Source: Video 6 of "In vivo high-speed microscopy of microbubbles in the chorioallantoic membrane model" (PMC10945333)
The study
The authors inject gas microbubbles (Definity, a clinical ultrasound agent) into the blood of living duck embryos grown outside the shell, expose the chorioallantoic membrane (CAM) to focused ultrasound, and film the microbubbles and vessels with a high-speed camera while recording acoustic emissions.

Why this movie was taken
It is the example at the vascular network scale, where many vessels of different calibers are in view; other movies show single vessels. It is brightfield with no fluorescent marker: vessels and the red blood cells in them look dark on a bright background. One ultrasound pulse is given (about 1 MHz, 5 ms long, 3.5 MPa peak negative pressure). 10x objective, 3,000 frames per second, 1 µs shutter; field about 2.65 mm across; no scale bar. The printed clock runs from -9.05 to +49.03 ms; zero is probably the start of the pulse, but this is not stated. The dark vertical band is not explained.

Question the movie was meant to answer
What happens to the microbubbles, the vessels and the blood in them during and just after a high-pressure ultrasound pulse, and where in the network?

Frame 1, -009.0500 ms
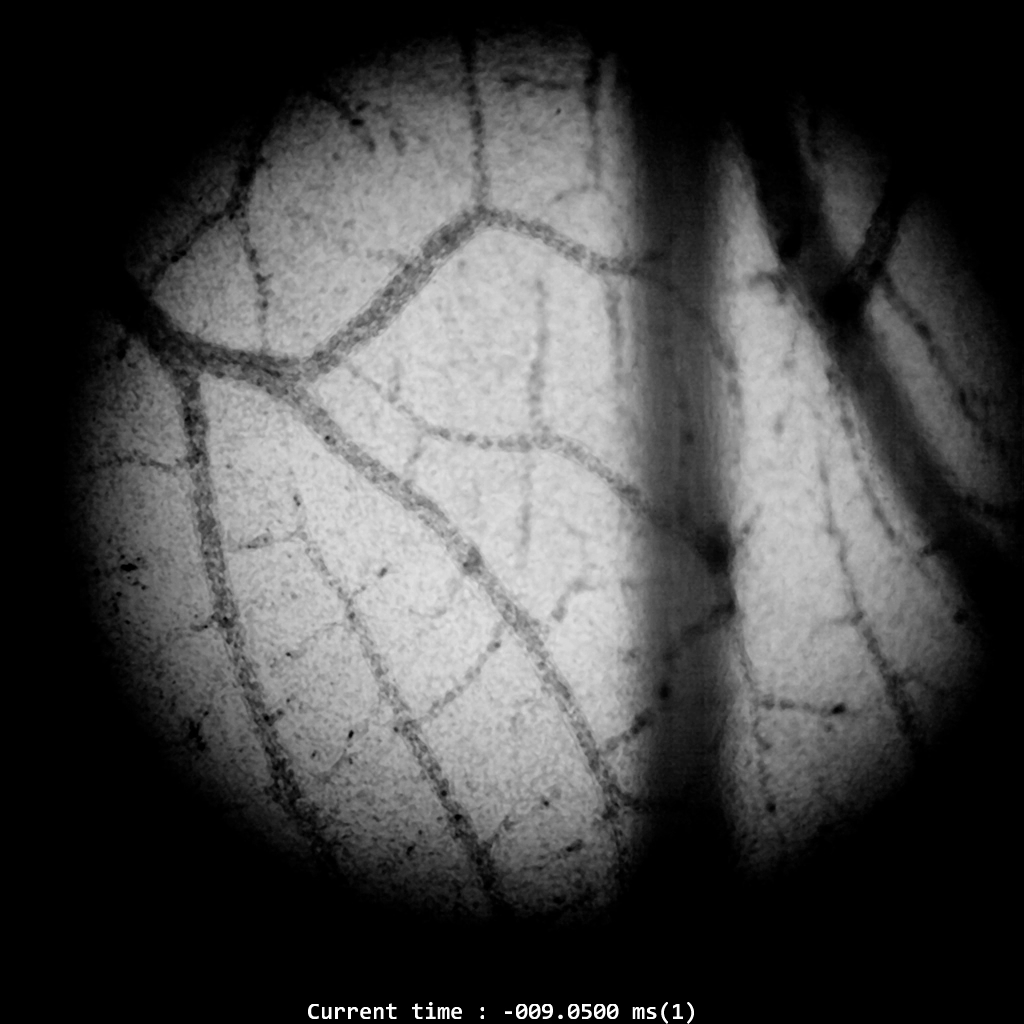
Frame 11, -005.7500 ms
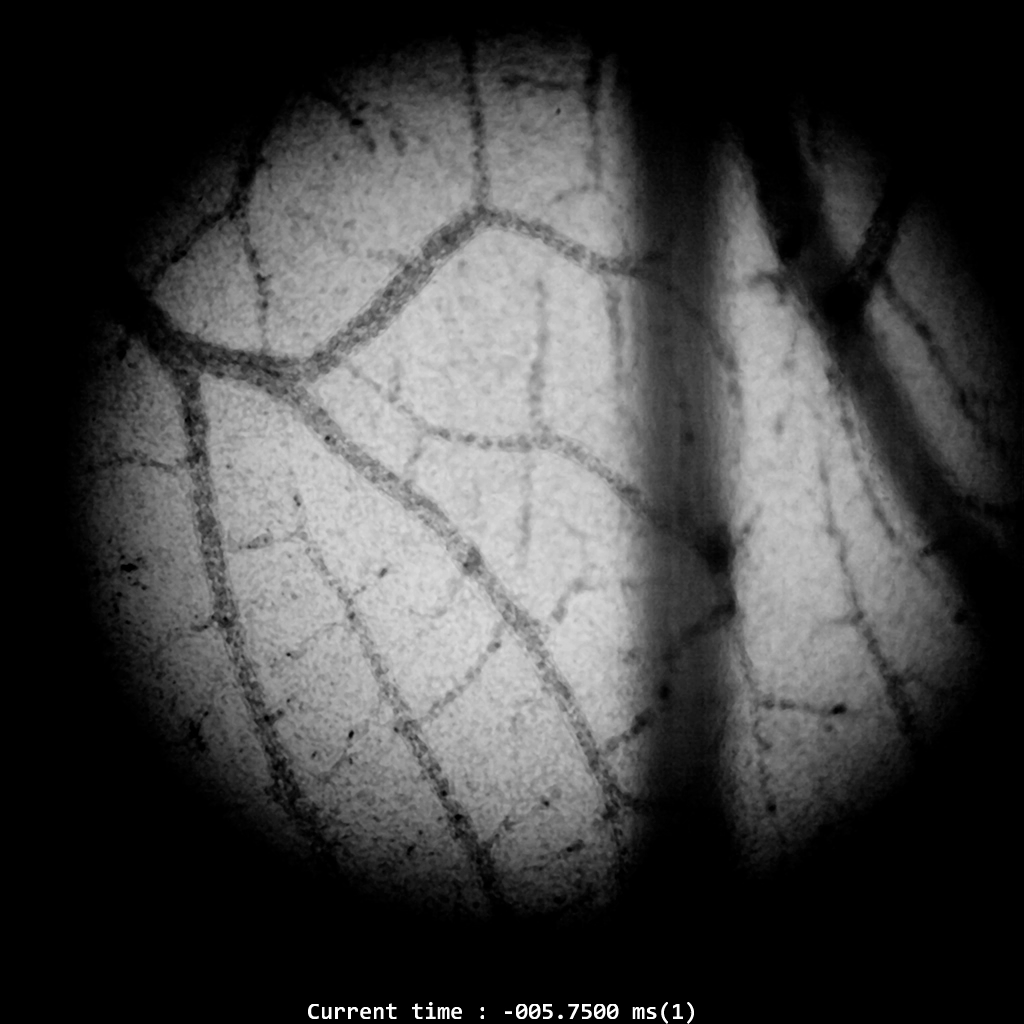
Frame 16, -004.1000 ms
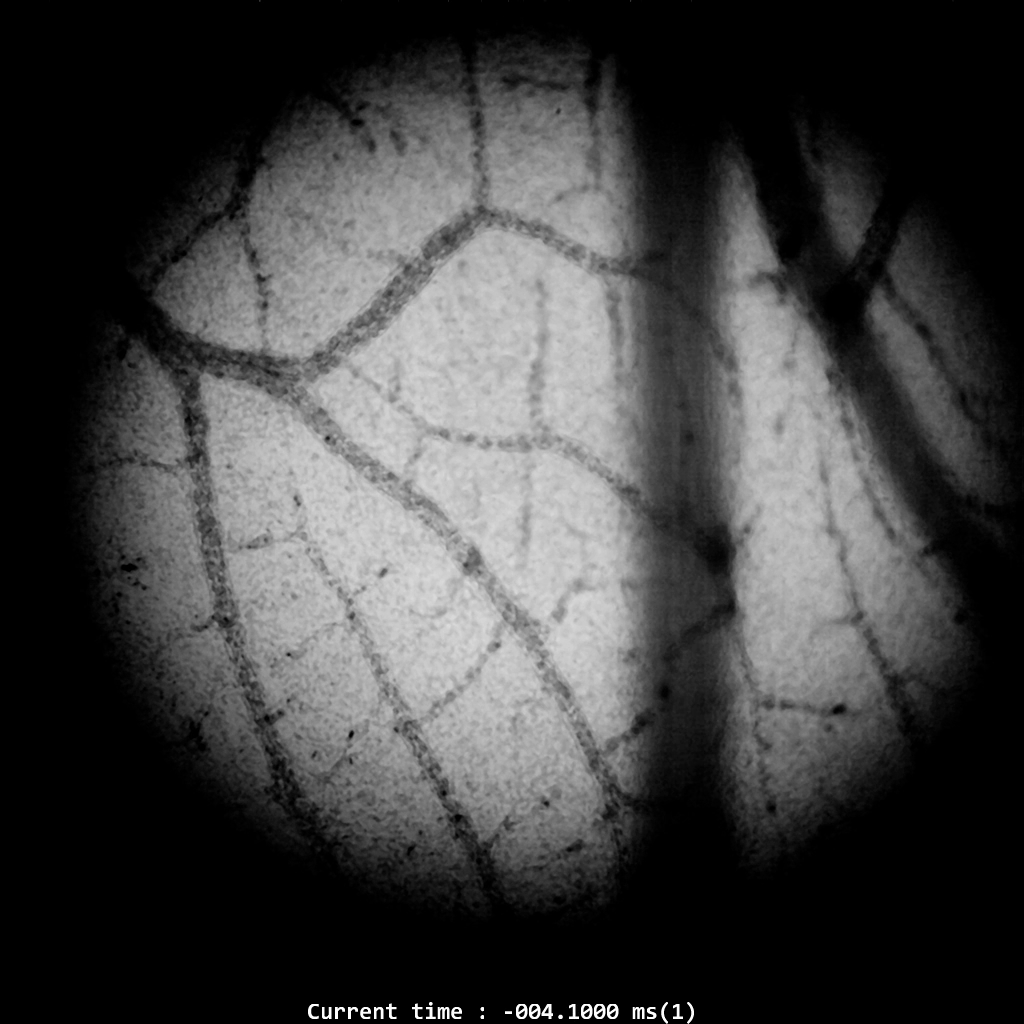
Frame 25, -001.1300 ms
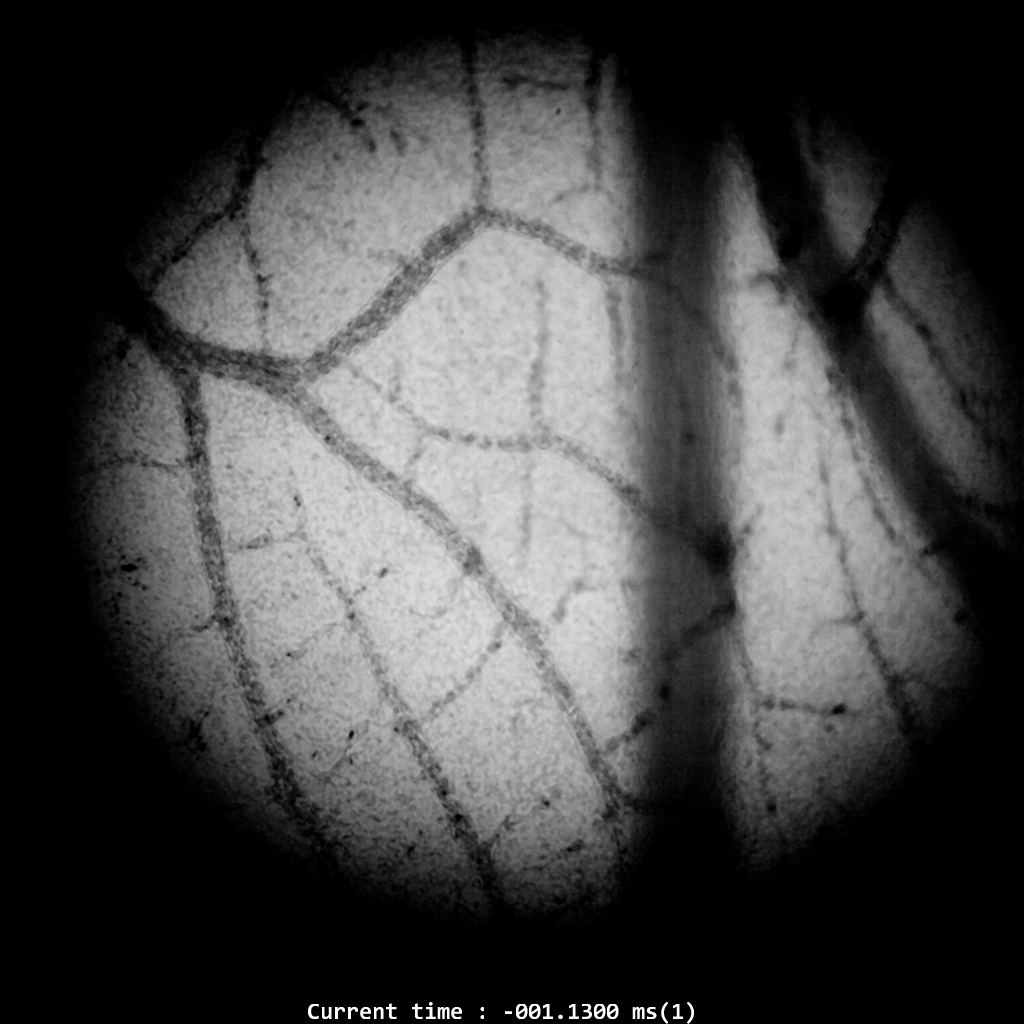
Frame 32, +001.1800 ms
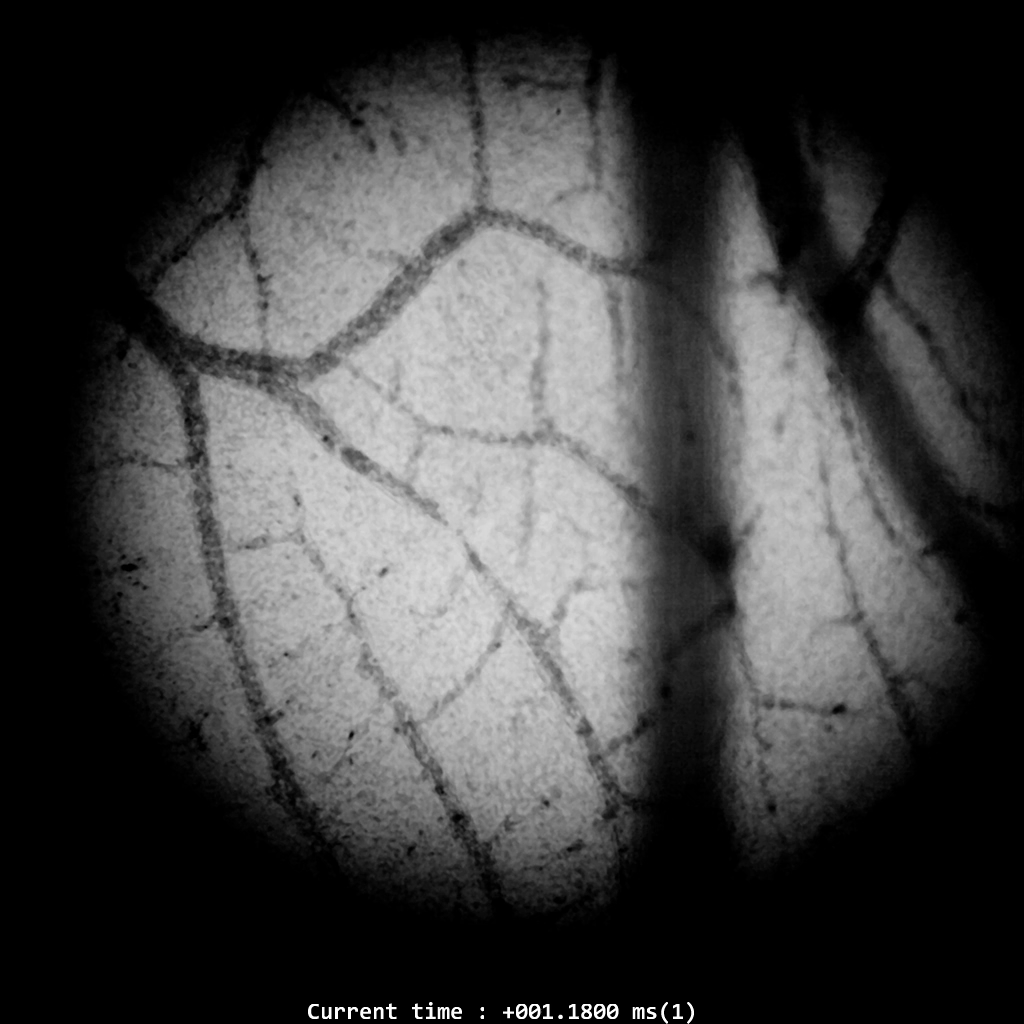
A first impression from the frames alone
The far stump of the break coincides with a dark knob that was there before the ultrasound. Before the pulse the branch carries a compact dark knob. After the pulse the rounded far-side red-cell cap sits at essentially the same place, already by frame 31, and stays there. The notes treat the cap as cells packed against the break. If the knob is a fixed structure, such as a branch point, a vessel crossing in depth, a bend or an adherent cell clump, it may have stopped the gas, held the wall or trapped bubbles beforehand. That would help explain why the break formed here and why this end barely retracts although cells around it moved by tens of micrometres.

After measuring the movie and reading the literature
Torn vessel end sits at an existing landmark
When an ultrasound-driven bubble tore out of a small vein, one of the two ends of the gap lay within about 10 micrometres of a dark, fixed spot that was there beforehand, but nothing shows that this spot caused the tear or held the vessel in place.

The injured branch is a small vessel whose cells drift up and left toward the larger trunk, so it probably drains toward it. On it sits a compact dark knob, the darkest place along the branch. In the 8 ms before the pulse the knob hardly moves while red cells advance about a pixel. Only 6 of 50 positions lag like this, in three clusters: the knob and two places near side branches. Dark places tend to lag in general, and the window is short, so this is moderate evidence of a fixed structure. A faint side vessel seems to reach the knob, but weakly: 90th-95th percentile of random segments.

At onset a bubble cloud appears beside the knob and leaves sideways. One frame later the dark material is about 20 pixels, 50 micrometres, up the field. Within about 1 ms it is back within about 3 pixels and stays there. The blood on both sides has been cleared, and the downstream front does not reach it. The first reader is right that the cap lies where the knob was, and packing of downstream cells does not explain the cap's early appearance. By chance, a position would fall this close to one of three to five landmarks 5-8% of the time.

Several measurements limit the finding. About 60% of the darkness and area is lost, including the darkest corner, so this is not an untouched rigid plug. Tissue beside the vessel also moves about 9 pixels and relaxes, so the spring-back is not evidence of a special anchor. The other stump of the same break, at one of the palest places beforehand, has no landmark: 1 of 2 stumps. The gap centre is about 57 micrometres from the knob, but 39-53% of random points on the branch fall as near a landmark. The lower bleed has no distinct dark knob of this kind. Five other movies gave no clear repeat; two could not test it and one is obscured by printed marks.

The source paper already scores injuries near branch points and suggests bubbles are trapped or slowed there. Figure 2F shows this event without singling out the knob. An earlier tumour study also saw disruptions near bifurcations.

What is seen is one stump of one break settling on one earlier landmark. That it is a junction is inferred. That it stopped gas, held the wall or chose the break site is untested or unsupported.

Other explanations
1. A vessel crossing in depth with no join: about 20%. FOR: fixed and darker. AGAINST: over half its darkness goes when the branch empties. Its moving with the branch no longer counts against it, since flanking tissue moved too.

2. An adherent red-cell clump: about 18%. FOR: partial loss and changed outline. AGAINST: a side vessel seems to reach it, and it would have to survive clearing of the lumen on both sides.

3. Drifting cells with a chance match: about 7%. FOR: chance match 5-16% depending on tolerance, and dark places lag generally. AGAINST: knob shift -0.3 to -0.65 px against a median of -1.2 px.

4. The landmark chose the break site: cannot tell. The gap centre is about 22 px (57 µm) away, and 39-53% of random points on the branch fall that close to a landmark. The lower bleed, near (365,670), has no distinct dark knob like this one; the nearest clear dark spot is about 55 px away at (352,616).

5. The knob tethers the vessel: not supported. Tissue beside it moves and recoils similarly, by less with distance from the bubble track.

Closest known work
Nearest: PMC10945333 (source paper, opened). Same: this event, and events favouring bifurcations with bubble trapping as a suggested reason. Left as new: only the tracking of one dark landmark through the pulse and its match to one stump.

PMC9800738 (opened at bifurcation passages). Same: focal disruptions with dye leakage typically near bifurcations. Differs: tumour vessels, dye imaging; no stump or landmark tracking in the passages read.

PMC11798480 (opened at selected passages). Same: bubbles leaving microvessels and walls behaving elastically. Differs: brain slices, lower pressure; no landmark at the exit site in the passages read.

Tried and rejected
My earlier view that the knob snaps back because it is tethered: dropped, since flanking tissue moves about 9 px and recoils too. My earlier estimates of about 65% (break near a landmark) and 9% (cap within 3 px) were rough inferences; computed values are 39-53% and 5-8%. Whole-knob template matching through the pulse failed, correlations about 0.55-0.72 with jumps to the search edge; blob centroid and kymograph used instead. Some flanking-tissue matches are poor (correlation 0.55-0.8); only those at (515,560) and (520,540), 0.88-0.96 from frame 27 on, are relied on. Automated Video 15 test was swamped by flow detections and printed marks and is not used either way. A check ran out of memory. Brightness flicker about every 10 frames was normalised.

